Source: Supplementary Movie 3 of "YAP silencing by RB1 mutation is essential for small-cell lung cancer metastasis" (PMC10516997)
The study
The authors use human small-cell lung cancer lines, which carry RB1 and TP53 mutations and have very low YAP, grown in culture, under confinement and as xenografts in nude mice. They test how YAP and its regulators affect cell migration and metastasis.

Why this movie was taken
Most of the migration assays are done in dishes, with cells confined in a gap about 3 µm high. This movie looks instead at tumour cells in a xenografted mouse. The cells are human H526 cells labelled with EGFP (green); elsewhere in the paper EGFP marks control cells without induced YAP, and this is probably the case here, though the caption does not say so. Single panel. A white box marks a region of interest; its purpose is not explained. The printed clock runs from 00;00;00;00 to 00;02;56;27, which looks like hours;minutes;seconds;video frames, so about 177 s over 207 frames; it is not certain that this is real time. No scale bar is visible in the first and last frames.

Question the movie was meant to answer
Do the tumour cells move within the tumour of a xenografted mouse, and if so, with what shape and at what speed?

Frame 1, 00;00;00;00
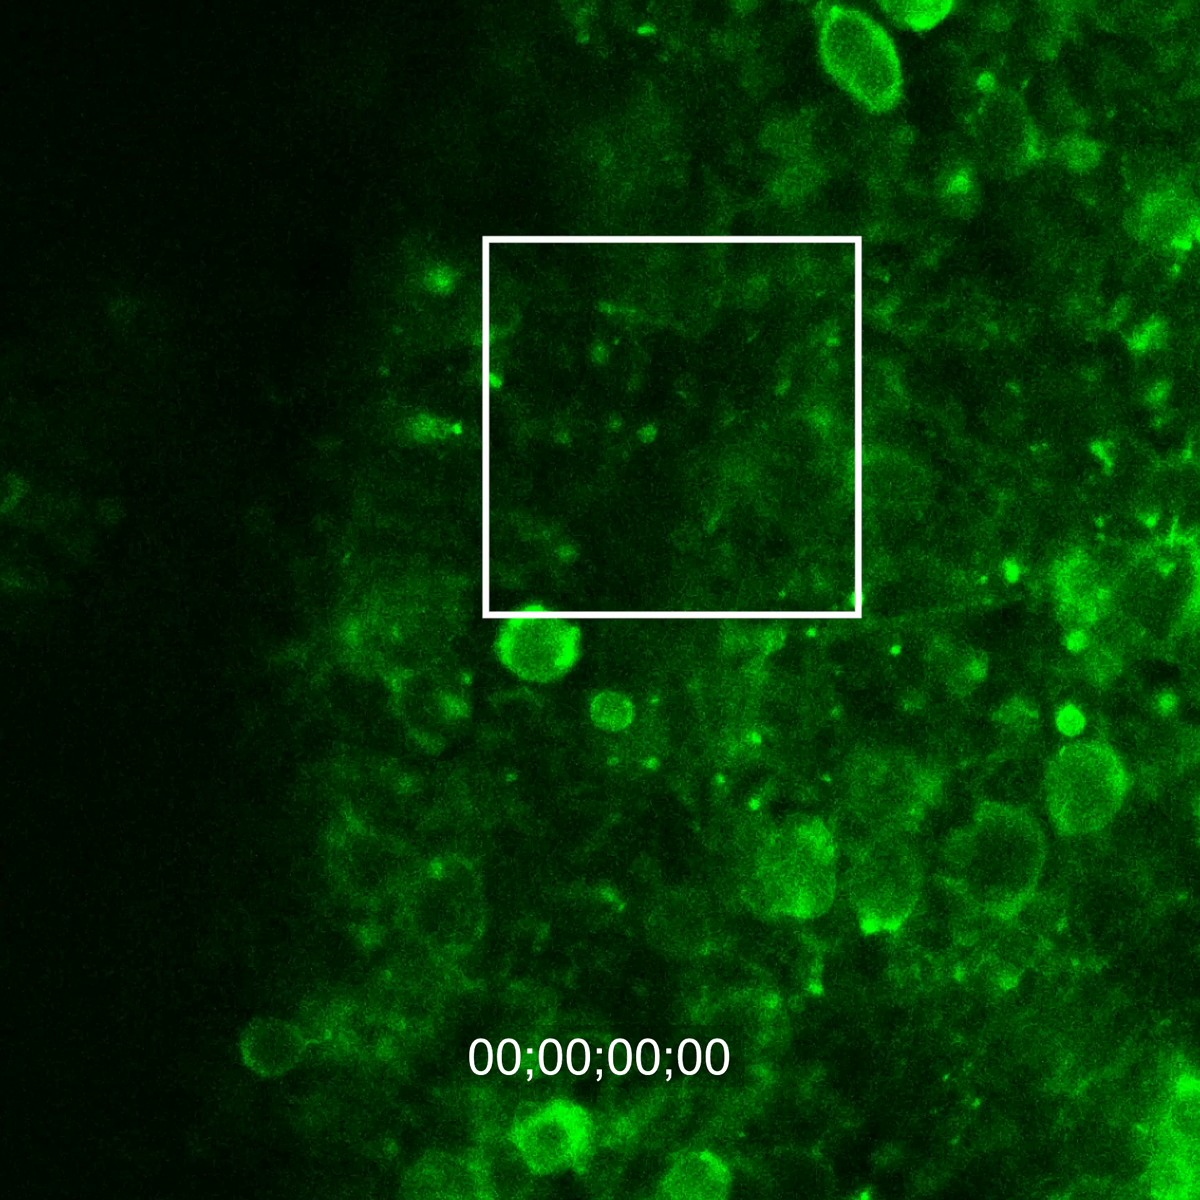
H526 small-cell lung cancer cells sit here in a tumour grown in a mouse, among host stroma, vessels and matrix that carry no label and so stay dark. Lines like this one usually grow in suspension, with low YAP and weak integrin adhesion. In other weakly adherent cells, confinement can trigger amoeboid movement: actomyosin contraction raises internal pressure, the membrane blebs or a stable front forms, and the cell pushes through gaps without firm adhesions. Crowded tumour tissue could supply that confinement, and the movie asks whether it does. At several µm per minute, a fast amoeboid cell would cover about one diameter in three minutes if the clock is real time; slow mesenchymal crawling would barely show.

At the start most distinct cells are rounded, one is a smooth oval, one small cell at the dark margin has a short tail, and none has an obvious long protrusion. EGFP is strongest at the rim of many cells. Free EGFP, at about 27 kDa, is below the usual 40-60 kDa limit for passive entry into nuclei (PMC9437005), so a large nucleus alone would not explain the dark centres; cytoplasmic retention or membrane enrichment is possible. A bright round cell abuts the boxed region with an uneven rim. The small round bodies and puncta nearby could be blebs, debris, dying-cell fragments or cell tips crossing the optical plane. Rounding fits an amoeboid state but equally a resting or dying cell; one frame cannot show movement.

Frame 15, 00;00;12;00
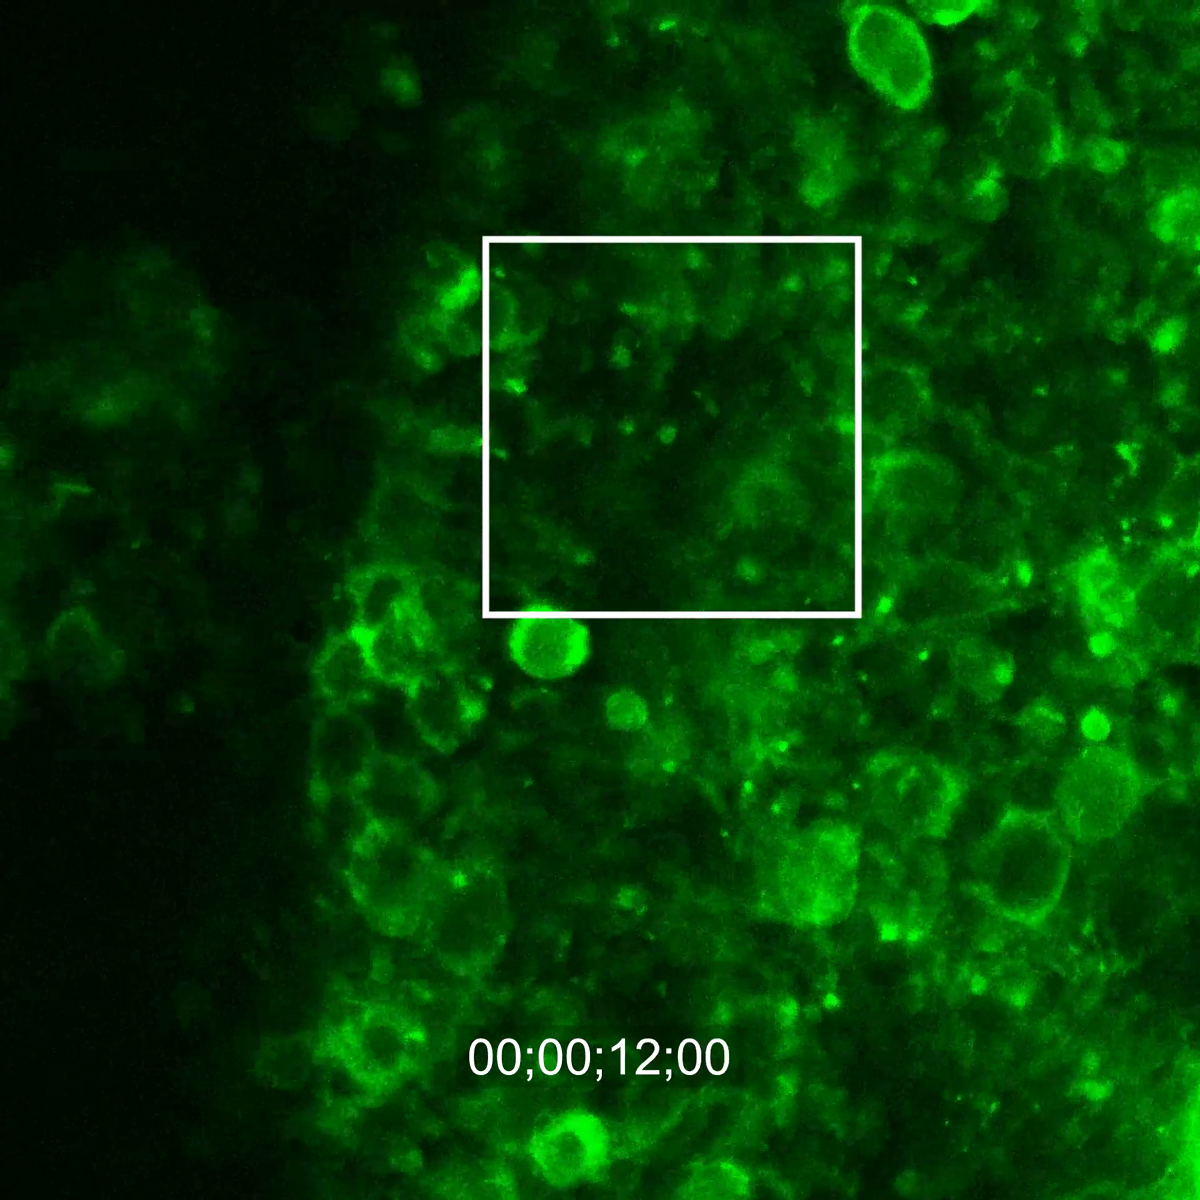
The tumour tissue is shifting as a whole, and no cell is clearly migrating through it yet. The oval cell, the round cells and the puncta all move the same way, away from the dark margin, by a fraction of a cell diameter. That probably reflects breathing, pulse, tissue relaxation or stage drift. Deep cells move about 0.3 of a round-cell diameter, and cells nearer the margin about 0.2. The bright round cell beside the box moves with its margin-side neighbours, so it gives no sign of independent movement.

Along the margin, closely packed ring-shaped cells emerge in place while the tailed cell below them fades, so the focal plane has probably moved in depth. They show that tumour cells line this dark space, which could be a vessel, cleft or unlabelled stroma. The general brightening is too fast for new EGFP synthesis. The ring-shaped cells keep their outlines, with no clear bleb cycle or advancing front.

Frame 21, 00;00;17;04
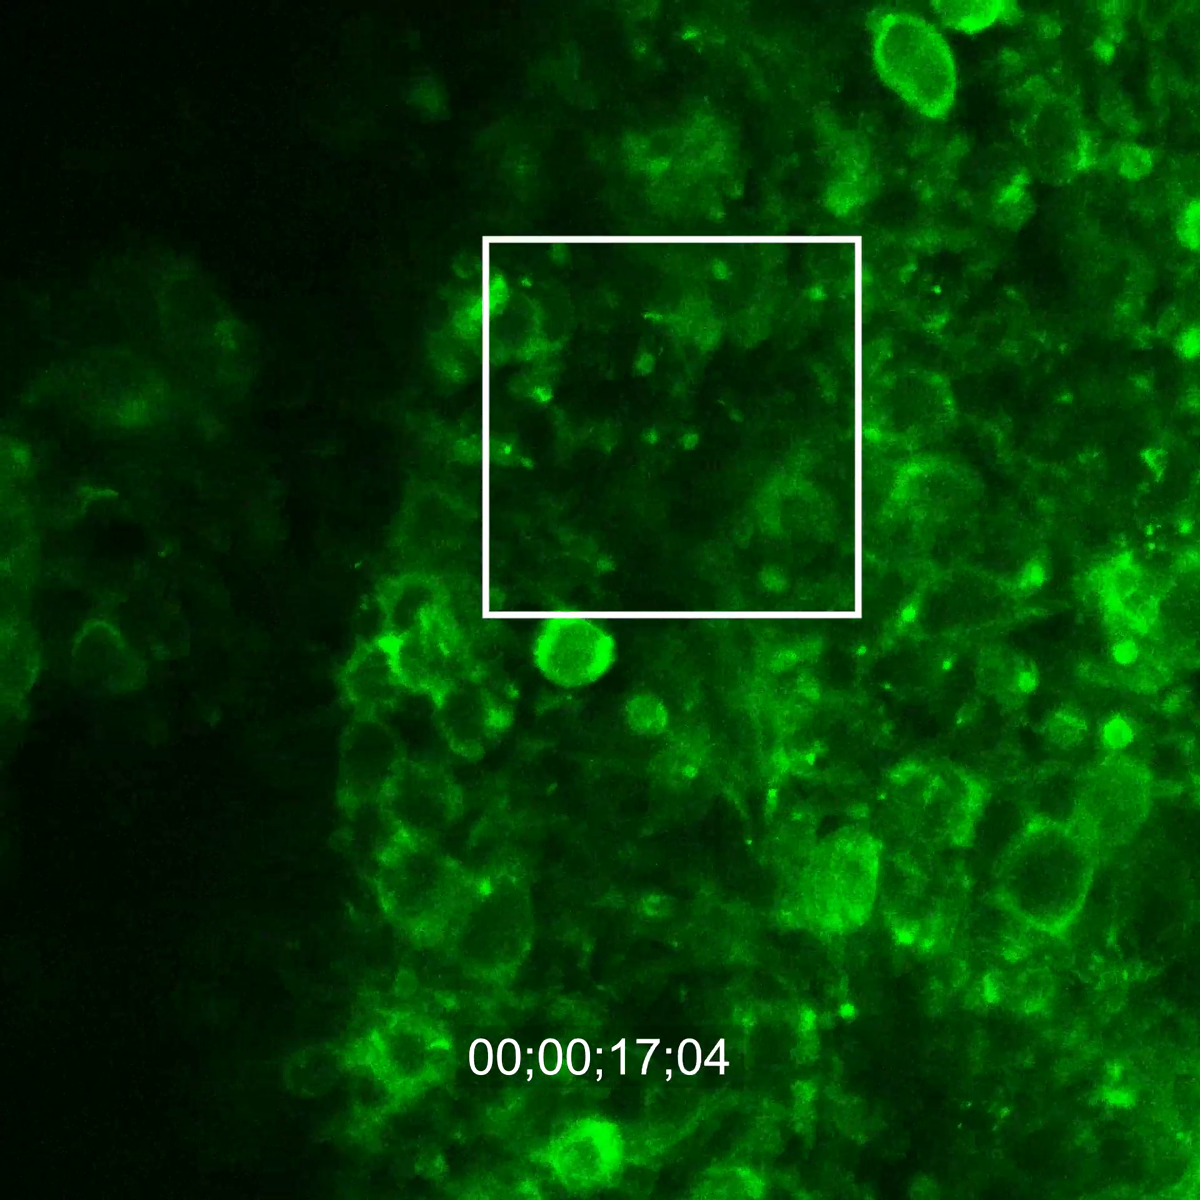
The tumour tissue keeps being carried passively, and no cell visibly crawls through it. The oval cell, the bright round cell and the puncta in the boxed region all travel together, about a third of a round-cell diameter in five seconds, and hold their relative positions. If the clock is real time and these cells are about 10 µm across, that is roughly 40 µm/min, faster than most amoeboid migration. The slide is steady and one-way, so tissue relaxation or drift now seems likelier than breathing or pulse, although sparse sampling could mask a fast rhythm.

Margin-lining and deep cells now shift about equally, so the earlier difference between them has gone and the tissue is not visibly compressing. The bright round cell keeps pace with its neighbours and stays round, without a bleb or leading front. In the boxed region a diffuse EGFP patch begins to brighten; with the depth still changing, it is probably cytoplasm coming into the optical plane. Fine streaks sharpen deeper in the tumour, and could be thin cell processes coming into focus rather than new growth.

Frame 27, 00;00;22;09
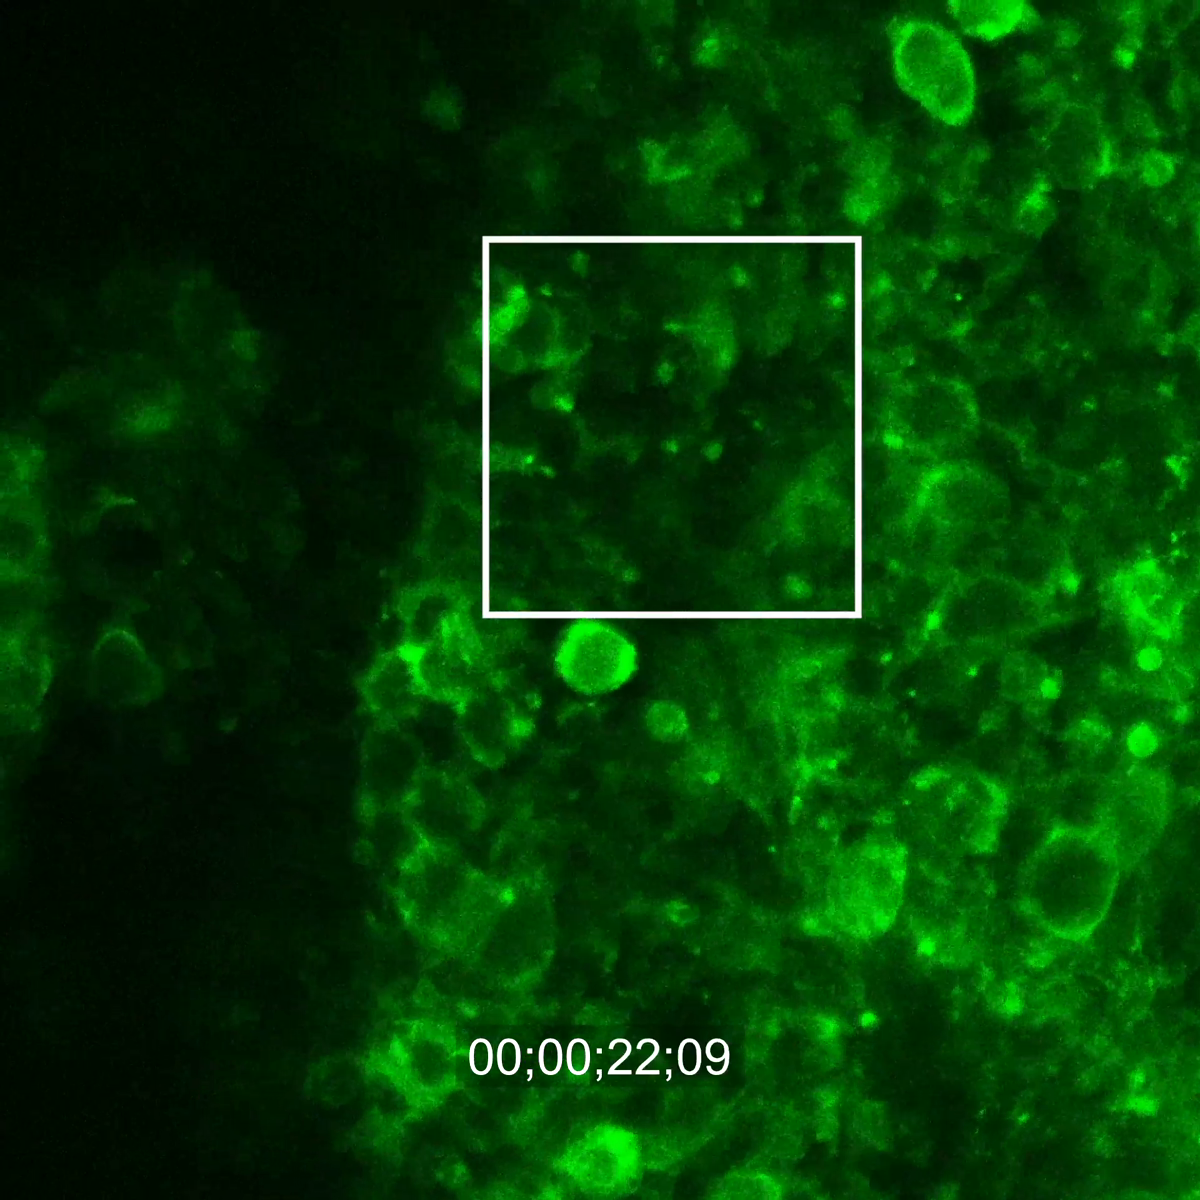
The tumour is still being carried as one piece, and no H526 cell visibly migrates through it. The oval cell, the bright round cell, the boxed puncta and the margin-lining cells all slide the same way by about a third of a round-cell diameter, steadily and without reversing. Dim cells across the dark space move with them, so the space is not visibly opening or closing. Tissue settling or stage drift therefore remains the likeliest cause, although sampling about once a second could hide breathing or pulse.

In the boxed region the diffuse EGFP patch becomes a compact mass, and its lower edge advances about a fifth of a round-cell diameter relative to a neighbouring punctum. This could be a cell beginning to extend, but the plane is still changing, so it may only be entering focus.

Deep and margin cells move about equally, so the tissue is not visibly compressing. The bright round cell keeps a compact outline and its place among its neighbours, with no sustained bleb or leading front. The fine streaks blur again and the striped cell below them changes profile; this probably reflects a changing optical section rather than retracting processes. Five seconds is too short to rule out slow migration.

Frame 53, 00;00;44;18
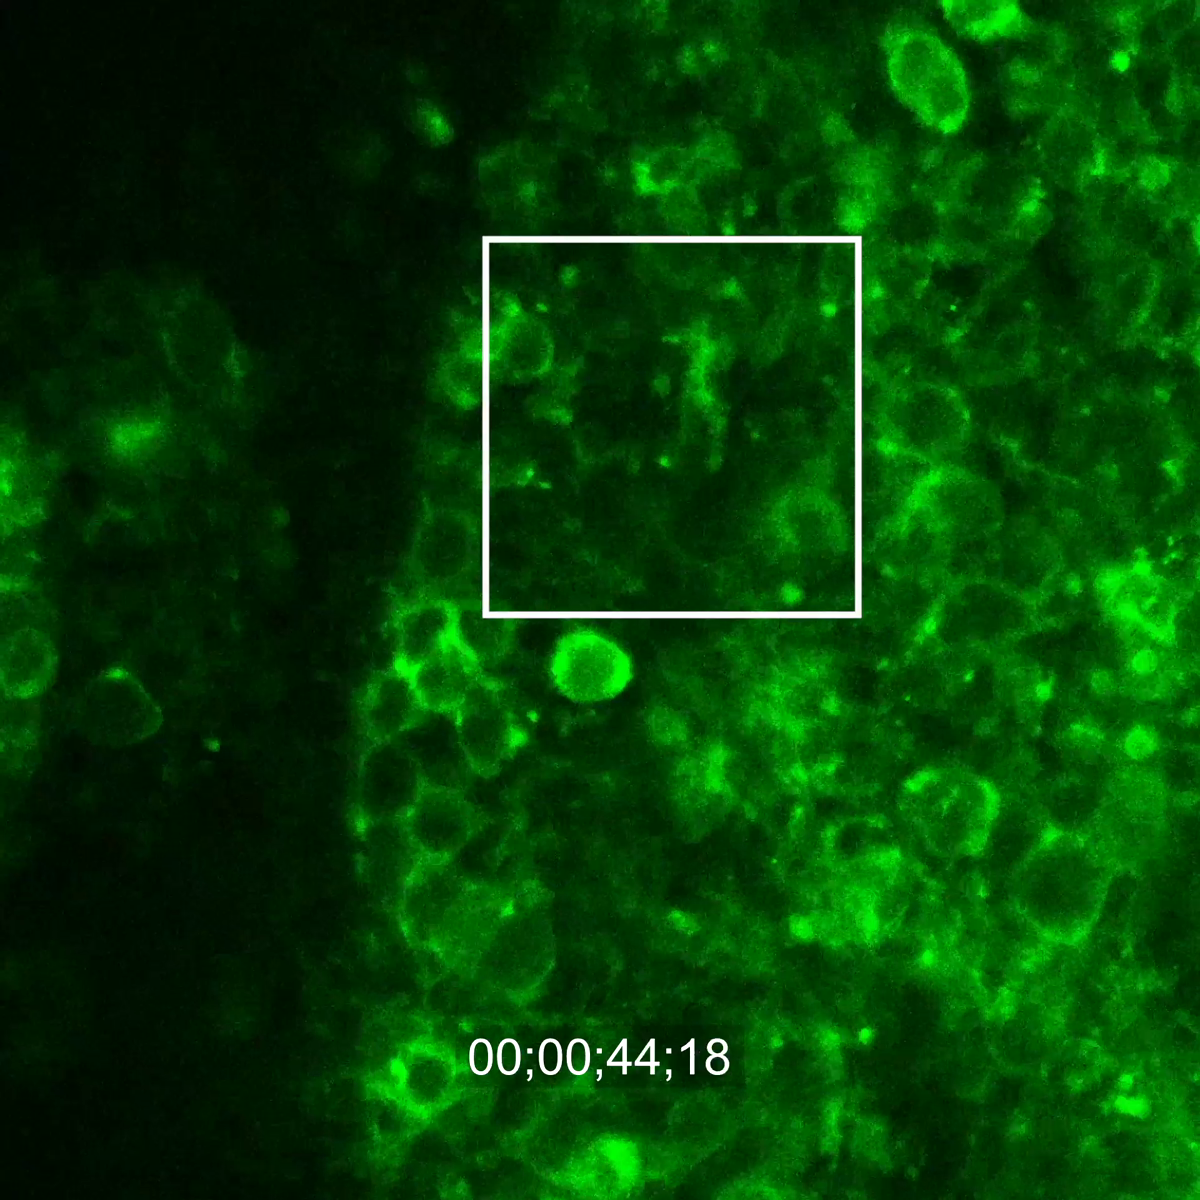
Inside the box, an H526 cell or cell process elongates as an irregular strand, the first candidate for a migrating cell. The compact patch already present at 22 s strengthens and lengthens until the strand is nearly two round-cell diameters long, while its upper end and most neighbouring puncta hold their positions. Its bright front advances about 0.6 of a diameter in 22 s, and a faint fork ahead of it nearly one diameter, as two prongs around a dark rounded body. With 10 µm cells and a real-time clock, that is roughly 15-25 µm/min. Confined stable-bleb zebrafish cells migrate at about 17 µm/min (PMC4328143), so a soft protrusion squeezing between neighbours could do this.

One prong ends at a punctum already there, so some of the length may have come into focus. The depth does change: margin-lining rings sharpen while the small round cell deeper in fades. Most of that happens before about 35 s, however, and the strand keeps lengthening afterwards, which favours real local movement without proving it. The shared slide stops and eases back, for a net shift of only about a fifth of a diameter, which makes independent movement easier to detect. The bright round cell keeps its size, shows no sustained bleb and stays with its neighbours.

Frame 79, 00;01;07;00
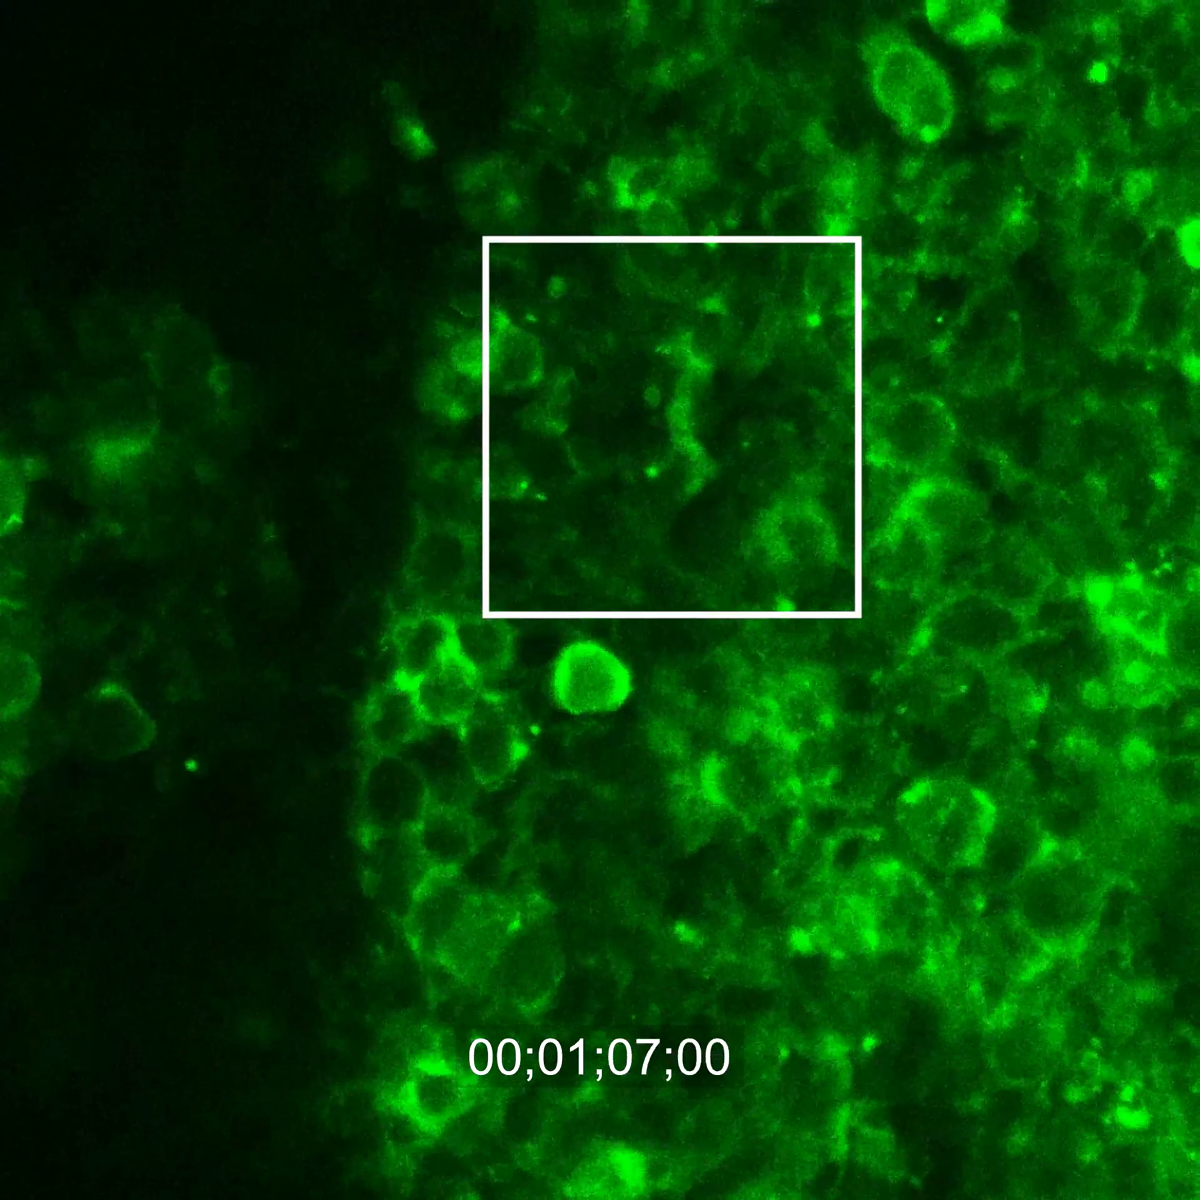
The strand in the boxed region now behaves more like a deformable H526 cell or process moving through the tumour. Its lower limb fills with EGFP within about six seconds, more than doubling its signal by 51 s while the upper end dims by about a sixth, so cytoplasm is probably flowing toward the lower end. The tip then thickens into a bent foot and advances another fifth of a round-cell diameter by 67 s relative to the nearby punctum, about 8 µm/min if the round cells are about 10 µm across and the clock is real time. That is within the amoeboid range known elsewhere. The upper end stays put, so the cell has not left its site. A tilted process entering focus could look similar, but the neighbouring punctum stays sharp and tissue outside the box changes little meanwhile.

The tissue deforms unevenly: the boxed region slides toward and along the dark space, while the lower margin moves slightly the other way and the space there widens. That weakens the simple one-way settling I favoured earlier. The bright round cell follows its local neighbours and stays compact, showing no migration of its own.

